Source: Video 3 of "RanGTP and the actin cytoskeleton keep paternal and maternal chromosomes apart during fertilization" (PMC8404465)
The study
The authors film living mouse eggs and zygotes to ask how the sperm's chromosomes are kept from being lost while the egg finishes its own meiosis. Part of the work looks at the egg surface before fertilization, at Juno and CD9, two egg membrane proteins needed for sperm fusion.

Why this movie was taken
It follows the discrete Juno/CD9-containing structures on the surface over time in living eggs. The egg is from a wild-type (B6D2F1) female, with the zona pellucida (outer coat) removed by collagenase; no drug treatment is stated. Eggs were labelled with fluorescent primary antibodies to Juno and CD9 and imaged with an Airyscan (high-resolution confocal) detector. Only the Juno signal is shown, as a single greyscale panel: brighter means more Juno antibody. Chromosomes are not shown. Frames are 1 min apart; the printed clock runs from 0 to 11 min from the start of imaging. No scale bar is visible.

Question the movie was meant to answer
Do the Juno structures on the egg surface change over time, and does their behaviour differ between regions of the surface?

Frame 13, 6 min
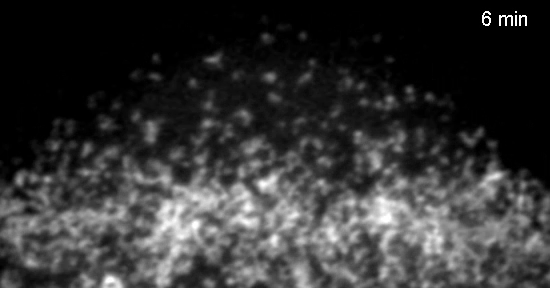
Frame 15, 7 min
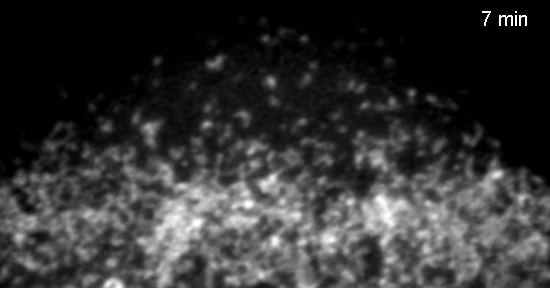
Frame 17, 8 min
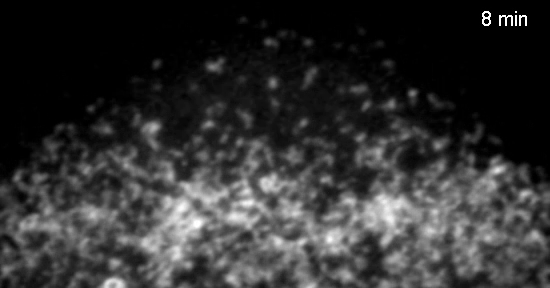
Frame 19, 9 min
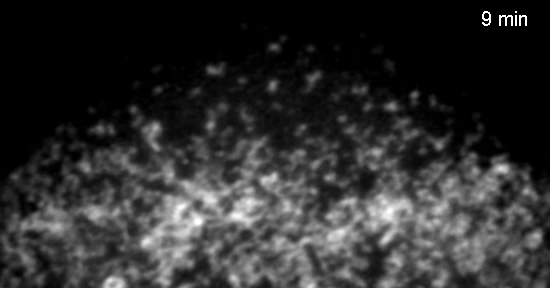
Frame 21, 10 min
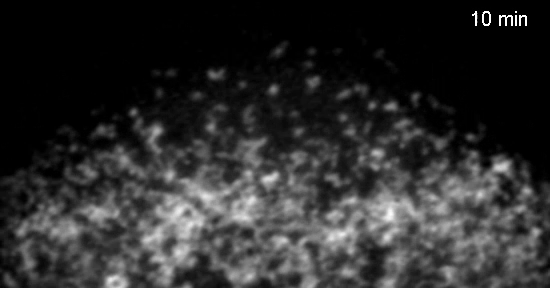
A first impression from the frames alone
Movement changes from one-way to convergent at about 6 min. Until 5 min, most cap puncta step toward the base while the dense zone is almost still. From 6-7 min the lower cap stalls, and the border and dense zone edge toward the cap while the summit keeps sinking. The visible cap loses nearly half of its height, and the border clusters do not spring back. Steady outward flow off the cap does not predict the reversed motion of the dense zone. Inference: the dome over the presumed spindle may be flattening because the actin cap relaxes, the spindle moves, or light or collagenase stresses or activates the egg. A tilt combined with a shift of the egg remains a strong alternative. If the change is real, part of the apparent Juno transport is a change in cortical shape.

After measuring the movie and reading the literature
Egg-surface flow slows while the view shifts
In one filmed mouse egg, Juno spots slide off the cap throughout; after about 6 min the spots also shift slightly back toward the cap and the slide slows low on the cap, but whether the egg moved or changed shape cannot be settled, and much of the apparent loss of the dome is fading haze.

Nothing in this movie can decide why the motion changes: it has no membrane dye, chromosomes or z data, and only one egg. The two other movies opened could not test it.

The mouse egg carries a bare cap over its chromosomes, a ring with sparse Juno structures (FA) and a dense Juno zone (DA). The authors report that FA structures slide toward a relatively stable DA. The first reader saw this become convergence at 6 min, with a sinking dome.

The timing is right. With repeated frames removed, block matching and punctum tracking agree that cap puncta descend at about 4 px/min until 6 min while the DA hardly moves. Then everything from cap to border gains an upward component of 1.5-2 px/min. DA tracks end nearly 7 px higher and do not return.

The word 'convergent' misleads. The surface was already converging, mostly faster, before 6 min. Relative to the DA, the 15 uppermost tracks show no step at 6 min; the 37 just below them do slow. Subtracting the DA thus leaves a real deceleration low on the cap.

I favour a small movement of the whole egg, at about 55%. The initial shift is nearly uniform, all zones end 4-6 px to the right, and one DMSO egg in Video 5 rolls conspicuously. Against this, the DA's rightward drift starts a minute after the reversal, the right flank moves more than the centre, the lowest rows hardly move, and the Video 5 egg was nearly still for its first 15 min. Simple rigid motion is therefore not shown, and a shape change stays possible.

Much of the dome's collapse is fading. The outline follows haze that dims against a clipped background, and puncta remain beyond it. But upper puncta do sink, and fewer remain near the summit. Video 5 does not test flattening.

The residue is a stall position that moves capward, from about row 140 to 90, clearly only in the left third. Crowding, light, antibody or projection could each do it.

Figure 3C appears to be this movie and already plots flattening FA tracks and slightly rising DA bands. Searches of open papers found no report of the late change. Verdict: a real onset in 1 egg, probably movement and fading on known flow, with cause open. The next step is 3D registration of the authors' other eggs.

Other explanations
1. True cap flattening, cortical relaxation or other shape change, alone or with drift (about 20%). For: upper puncta sink and are not fully replaced; the reversal is non-rigid; the lower cap slows at the same time. Against: convergence precedes 6 min, the 15 uppermost tracks show no step relative to the DA, and the outline follows fading haze with puncta beyond it. Video 5 does not test this: its profile deviations are mixed (-7 to +10 px) at 72-132 min and reach +22 later, as the cap rolls into view and the fitted radius changes 193 to 180 px.

2. Light- or antibody-induced slowing of flow as the main cause (about 12%). For: bleaching, gradual stall. Against: no dose control, and it does not by itself move the DA.

3. Whole pattern, FA flow included, is rigid rolling (about 7%). In 2-6 min, rms 2.01 px/min for the outline-sized sphere against 1.53 for regional flow; but a free-radius rigid fit nearly ties (1.56) in 2-6 min and has a slightly lower cost at 10-11 min (367 against 372), with implausible centres. The image fit alone does not exclude it; the paper's sperm-tail tracks argue for flow.

4. Egg activation or spindle movement (about 3%). Untestable here.

5. Tracking or display error as the cause of the reversal (about 3%). Repeats removed; block matching and forward-backward tracks agree.

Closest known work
Nearest, opened: PMC8404465 (the source). Same outward FA flow and stable DA; Fig. 3C plots the late bends. Left undescribed: the shift at 6-7 min and the capward stall, in 1 egg. PMC3179692 (opened by find; one passage returned): cap protrusion and spindle rotation at second polar-body extrusion; a shape change, but a protrusion in activated eggs. PMC10450504 (opened, passages): Juno/CD9 nanoscale localisation; passages read contain no surface-flow time-lapse. PMC8963852 (opened, passages): ERM/EWI and cortical tension; no flow reversal in passages read. PMC4966953 and PMC3072972 (abstracts in search only): streaming forces at the cortex, and Arp2/3 at the cap; no Juno tracking mentioned.

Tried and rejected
Rigid-sphere fit: degenerate when radius was free, so it does not exclude rolling. In-plane rotation: wrong dx sign. Circle fits to the outline: noisy and threshold-dependent, as the outline has shoulders. Bright-border position: ambiguous, since a relative threshold rises 177 to 165 while a fixed one falls 168 to 176. Outline as a z-slab edge: cannot be separated from bleaching with black clipping. Haze steps at 3, 6 and 9 min may reflect focus; no z record, although DA sharpness is stable, 0.040 to 0.045. Video 5 bulge measurement: not a valid test of flattening. My first draft cited it as evidence against flattening and leaned harder on shared drift; both are withdrawn.

